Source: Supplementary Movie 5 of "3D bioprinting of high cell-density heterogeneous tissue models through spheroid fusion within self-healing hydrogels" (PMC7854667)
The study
The authors place spheroids one by one in a support hydrogel, let neighbours fuse, and use this to build small human heart tissues modelling scarring after a heart attack. "Healthy" spheroids mix iPSC-derived cardiomyocytes and primary human cardiac fibroblasts at 4:1; "scarred" spheroids at 1:4.

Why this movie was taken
It compares rings of 8 healthy spheroids with rings of 7 healthy and 1 scarred spheroid, after 5 days of culture. Cells are loaded with the calcium dye Cal 520, whose fluorescence reports intracellular calcium. The signal is in false colour; there is no colour key, but blue is probably low and green to yellow higher. Only part of a ring is in view. The file seems to show one tissue after another, probably healthy first (no labels in the frames seen); in the scarred ring, the scarred spheroid is in the centre. Spinning disk confocal, 4x objective, recorded at 50 frames per second; playback speed and scale are not given.

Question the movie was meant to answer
How does the calcium signal change over time and across the tissue in each kind of ring, and does it differ between them?

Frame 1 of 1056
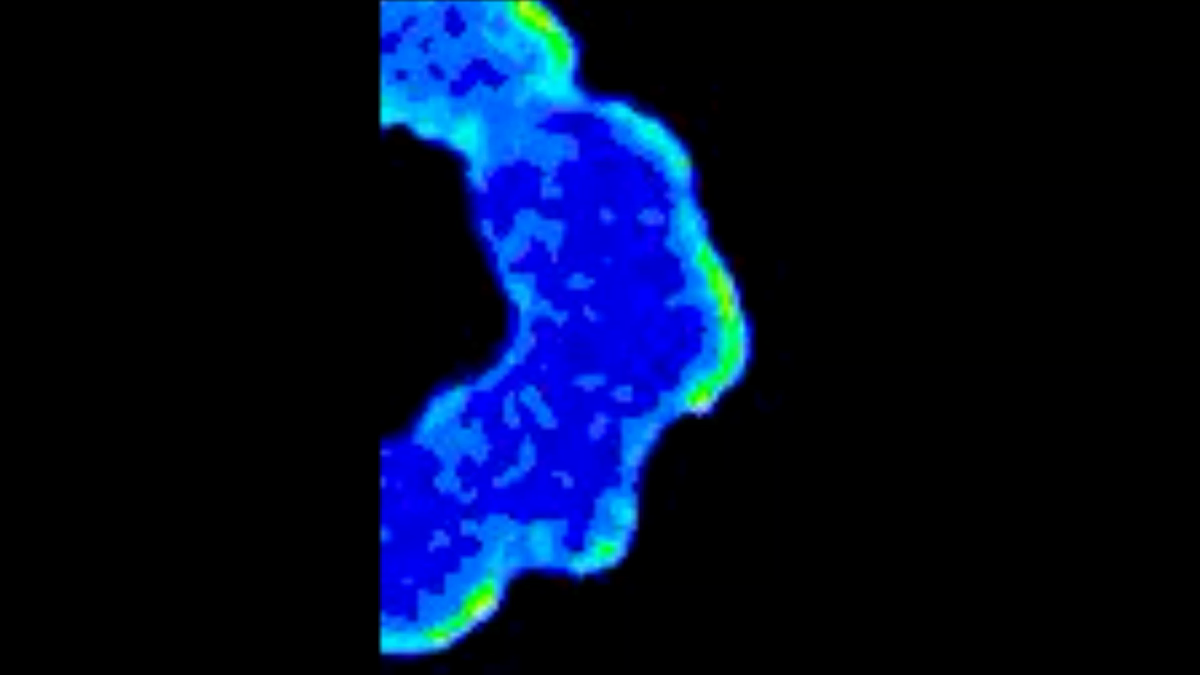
Several spheroids, each a mix of iPSC-derived cardiomyocytes and cardiac fibroblasts, have fused over five days into one curved heart microtissue. Their rounded outlines survive as lobes along the outer edge, but the tissue runs unbroken through the necks between them around the ring's open centre. This is probably the all-healthy ring, with cardiomyocytes outnumbering fibroblasts 4:1.

In cardiac muscle generally, an action potential opens L-type calcium channels. The entering calcium releases more from the sarcoplasmic reticulum through ryanodine receptors, myofilaments contract, and SERCA and the sodium-calcium exchanger then clear the calcium. Gap junctions pass excitation from cell to cell, so the recording tests whether cardiomyocytes in different spheroids fire together and, later, whether a fibroblast-rich scar delays or blocks that spread.

The ring is probably partway through a shared calcium transient: Cal 520 is raised along the outer and inner rims of every visible spheroid and in patches inside them, while most cores are lower. The uppermost spheroid is modestly higher throughout, perhaps because its cells respond more or carry more dye. The outer rim is highest, but Cal 520 intensity also depends on dye loading, which probably favours surface cells, so the rim need not hold more calcium. One frame cannot tell a rising or falling transient from a steady loading pattern; changes over time will.

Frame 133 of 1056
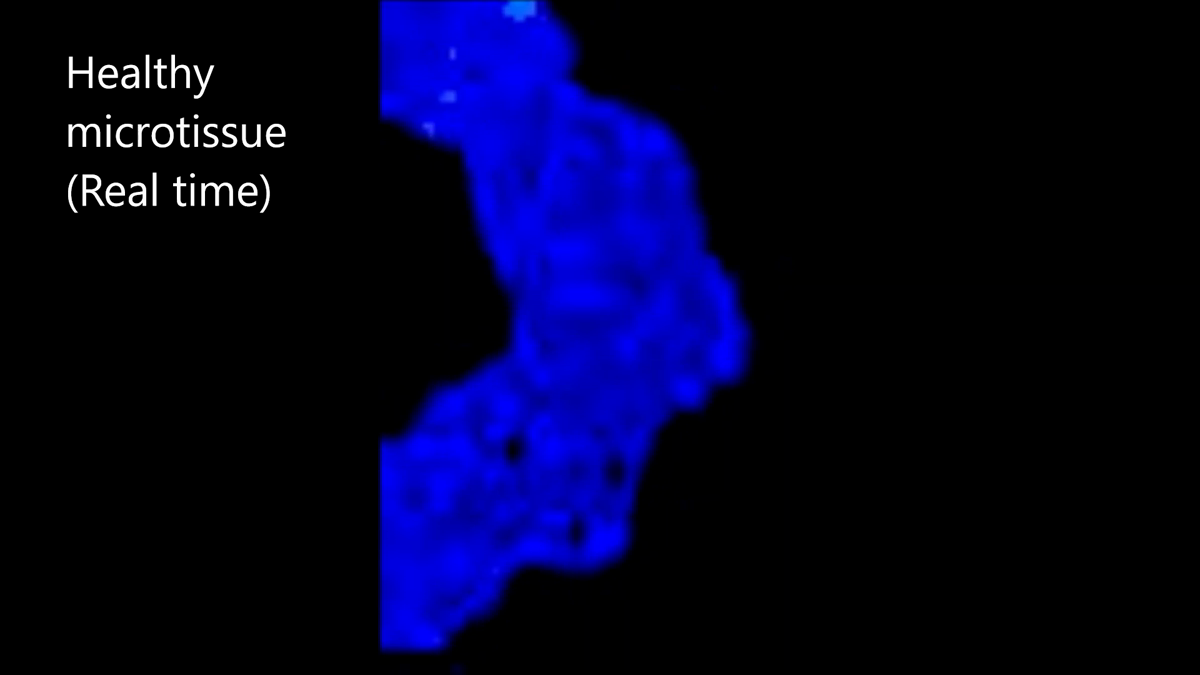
The healthy ring's cardiomyocytes cycle calcium together. Cal 520 falls from its opening level to a low, nearly uniform baseline by about frame 25, so the opening frame caught the end of a transient. It then rises abruptly across every visible spheroid between frames 65 and 67, peaks near frame 73, and is back near baseline by about frame 95, where it stays through frame 133. The outer rim falls and recovers with each transient, so dye loading alone cannot explain its signal, though it may exaggerate the rim's amplitude.

A shared rise across the fused necks suggests that excitation passes between spheroids, probably through gap junctions. At frame 67 the upper and middle rims have already reached about half of their peak and the lowest outer rim about a third, a hint that the lower tissue rises later or more slowly. The fast rise and longer decline fit triggered release followed by clearance, probably SERCA refilling the sarcoplasmic reticulum while sodium-calcium exchange exports the rest.

The uppermost spheroid stays slightly above its neighbours even at rest, but recovers in step with them. That fits brighter dye loading or a somewhat higher resting level better than slower recovery.

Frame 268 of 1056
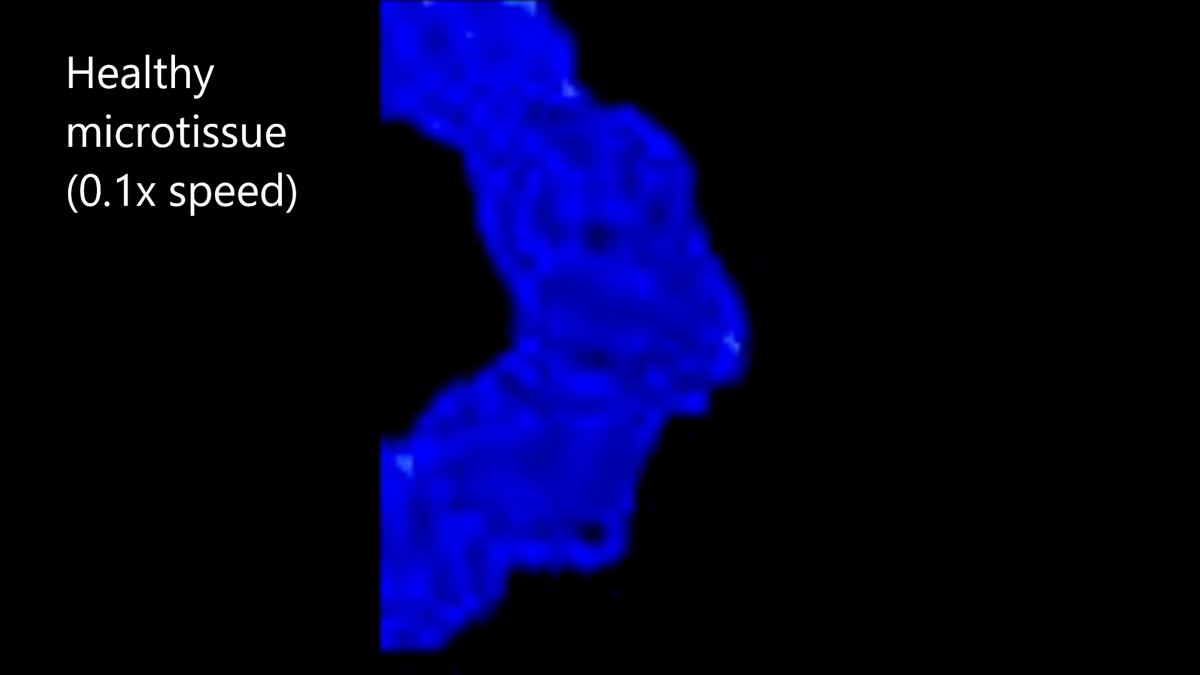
The healthy ring, identified by its label, fires another shared calcium transient and returns to diastole. Cal 520 jumps in every visible spheroid between frames 141 and 143, is highest at frames 145 to 149, is already falling by frame 155, and is near baseline by about frame 171. It starts 76 frames after the previous rise, with a long flat rest and no extra beat between. This supports spontaneous, coupled beating. The lowest outer rim again rises last or slowest.

The inner rim beside the ring's opening brightens too. The spheroid cores rise only slightly, but at about the same time as the rims. Surface cardiomyocytes therefore dominate the measured transient, either because they load more dye or are imaged better, or because they are better supplied with oxygen and more active. The weak core signal could also include light from the cells around it.

From about frame 195 the movie shows a slowed replay of the ring's earlier rest, beginning shortly before the transient of frame 67, and the tissue stays quiet through frame 268. This stretch covers little biological time and adds no new beat, so it is no evidence of slower beating. Scattered higher patches, mostly in the uppermost spheroid, are too small and changeable to mark where a beat will start.

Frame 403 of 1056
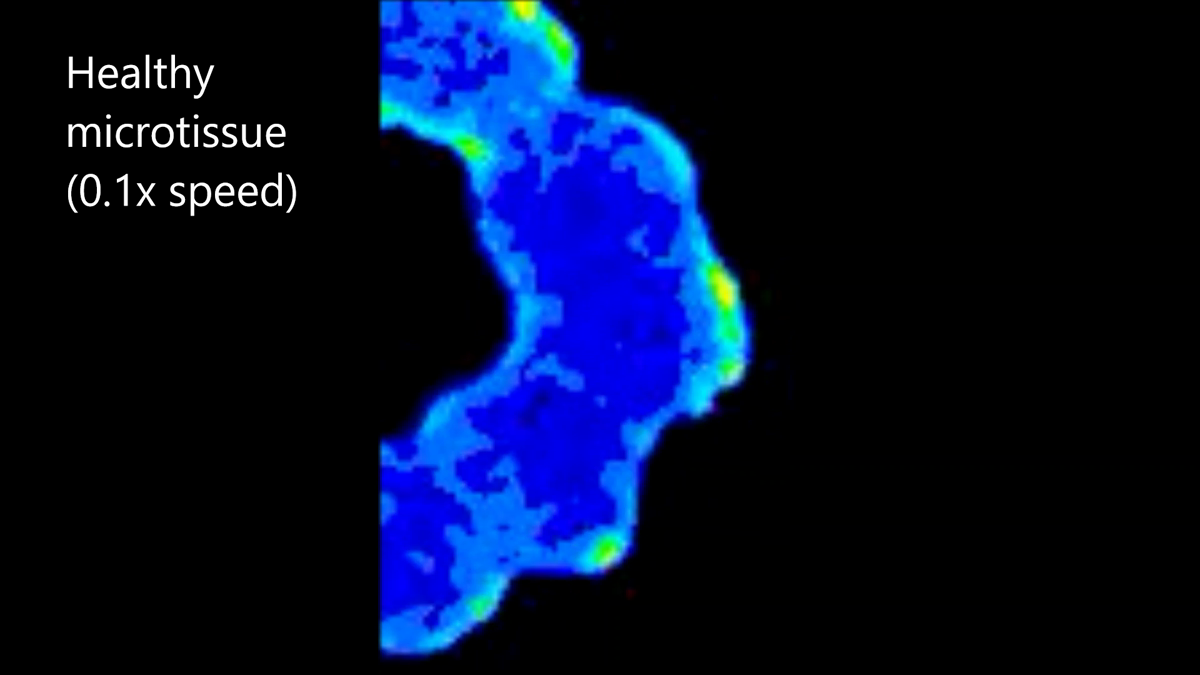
Slow playback now resolves the upstroke of a healthy beat. It is a replay of the transient first shown at frame 67, not a further beat. The cardiomyocytes stay in diastole through frame 371; at frame 373 Cal 520 begins to rise in the upper, middle and lower spheroids within a single recorded image, about 20 ms at 50 images per second. By frame 379 both rims are raised throughout. Excitation therefore crosses the fused necks quickly, as gap-junction coupling would allow, and the abrupt rise after a long flat rest fits action-potential-triggered release from the sarcoplasmic reticulum better than a slow calcium leak.

The spheroids do not climb identically. At frame 379 the upper and middle outer rims are at about half of the peak this beat reached at normal speed, while the lowest outer rim is at about a third, and it still lags near frame 399. The beat at frame 143 showed the same order. This could be spread from the upper to the lower spheroids, but with onsets inside one image, slower calcium release in the lower cells fits as well. Brightness also flickers between successive images, so small dips during the climb are not biology.

The signal extends inward by frame 403, especially in the lower spheroids and around the upper neck, while the middle spheroid's core rises only a little. The transient has not yet peaked.

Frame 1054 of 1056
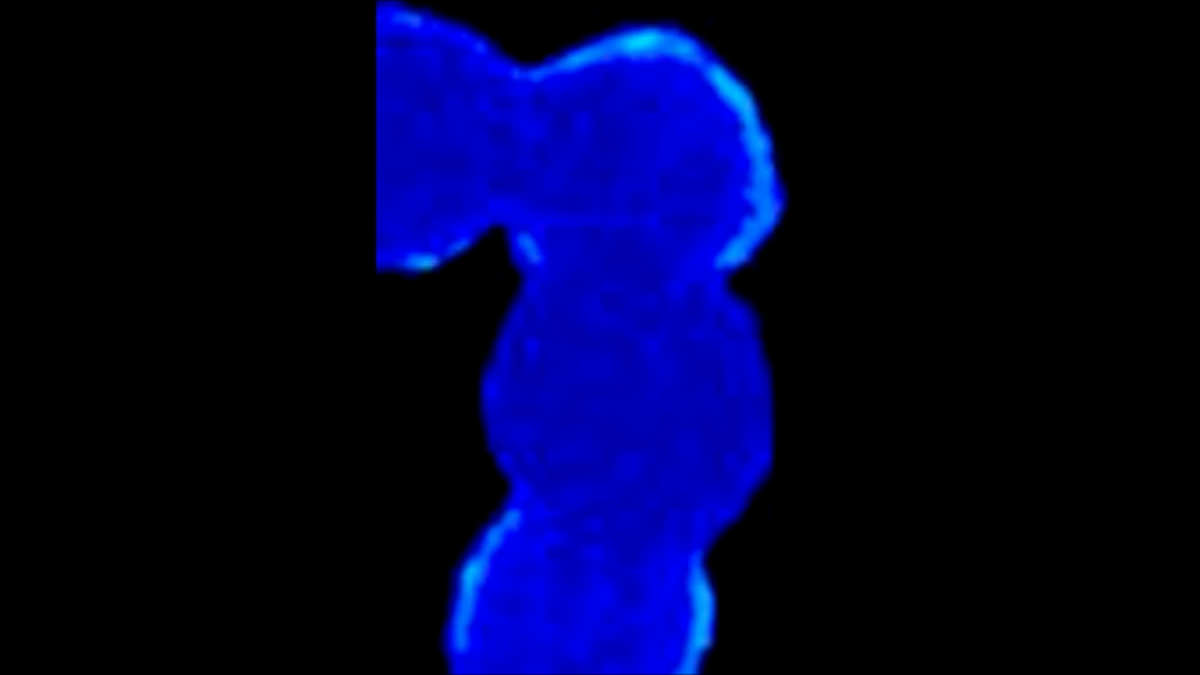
The healthy ring's replayed transient peaks near frame 425 and decays in all visible spheroids together, almost reaching rest before the movie cuts to the second tissue at about frame 615, labelled as the scarred ring. There the healthy neighbours fire on both sides of a central scarred spheroid that shows no clear transient. Two beats start at about frames 627 and 703, and slow playback repeats the first from frame 845; at frame 1054 it is late in its decay.

The lower neighbour leads. Its rims light while both upper spheroids are still flat at frame 627, and again at frames 845 to 849 in the replay; the upper spheroids follow together at frame 851, one recorded image later (about 20 ms at 50 images per second). In the second beat the lower rim is again further up at frame 703. The lower rim peaks near frame 869 and the upper near 887.

The scarred spheroid's own rim never lights. Its interior rises only faintly and in time with its neighbours, about a third as much as the core of the upper neighbour, which could be a weak response or stray light. Too few excitable cardiomyocytes, or weaker dye loading, would explain this. It need not mean none are active: in the same paper's movie of single spheroids, a scarred one fires weak, patchy rim transients.

The order suggests excitation travelling from the lower to the upper side. Current may have crossed the fibroblasts: in other fused cardiac spheroids, action potentials usually passed a pure fibroblast spheroid, with about 100 ms delay against 6 ms across a cardiomyocyte spheroid, and were blocked in about a quarter (PMC5929561). The lag here is shorter, and excitation could also have gone round the rest of the ring.

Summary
Fused spheroids of iPSC-derived cardiomyocytes and cardiac fibroblasts behave as beating cardiac tissue. In cardiac muscle generally, action potentials trigger calcium release, gap junctions pass excitation on, and pumps and exchangers restore diastolic calcium. Cal 520 reports this cycle.

The healthy ring opens late in one transient at frame 1, then fires twice in every visible spheroid, starting at frames 67 and 143 with flat rest between. The slow section (about frames 195 to 613) replays the second transient: rest through frame 371, first rise at 373, peak near 425, then slow decay. Rims rise most; cores rise slightly and in step.

The scarred ring, shown from about frame 615, fires at frames 627 and 703, and slow playback repeats the first beat from frame 845. Its healthy spheroids show strong rim transients on both sides of the central scarred spheroid, which stays close to baseline throughout. The lower neighbour rises before the upper ones.

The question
The movie answers this for these two tissues. In the healthy ring, calcium rises and falls as a shared transient in all visible spheroids, which begin within one recorded image (about 20 ms at 50 images per second). In the scarred ring, the transient is interrupted across the scarred spheroid in both beats, and the lower neighbour starts about one image before the upper spheroids. This fits a scar with too few excitable cardiomyocytes, or weaker dye loading, separating healthy tissue that still fires in a fixed order.

It does not show conduction block, since both sides fire at every beat. It also does not show the route: excitation may have crossed the scar or gone round the ring. The lag is at the limit of the recording, and the healthy ring's lowest rim also lags in its upstroke, so slower conduction through the scar is suggested, not measured. Beats start 76 frames apart in both real-time sections, but slow-section images change about every five frames in the healthy ring and every six in the scarred one, so playback may differ and equal rates are not certain. Rim signal is at least as strong in the scarred ring's healthy spheroids as in the healthy ring, but loading may differ. There is one tissue of each kind.

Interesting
Calcium signal is concentrated at tissue edges, with similar outer-rim hot spots in each beat. Surface cardiomyocytes may be more active or better oxygenated, or dye and light may reach them better. The pattern is clear, its cause uncertain. Genetically encoded calcium indicators, with sections stained for troponin and hypoxia, would separate these.

In the healthy ring, the lowest outer rim climbs later or more slowly than the upper and middle rims in both beats, yet decays in step with them. Slower release there fits this better than a pure conduction delay; confidence is moderate. Faster activation maps, with pacing from each end, would test it.

The scarred spheroid stays quiet at its rim in the ring, whereas an isolated scarred spheroid in the paper's other calcium movie fires weakly there, and less often than a healthy one. Display scaling or dye loading may explain the difference, or fusion to healthy tissue may alter the few cardiomyocytes present. Voltage imaging of the scarred spheroid, before and after cutting the far side of the ring, would show whether it carries current.

The scarred ring has deeper notches than the healthy ring, even between its two upper, presumably healthy spheroids; the scarred spheroid's upper neck is about 70% of its full width. Fusion may be less advanced there, narrowing the conduction path independently of scar composition. The difference could also reflect tissue variability or focal plane. Neck width, connexin 43 and conduction delay could be measured across replicate rings.

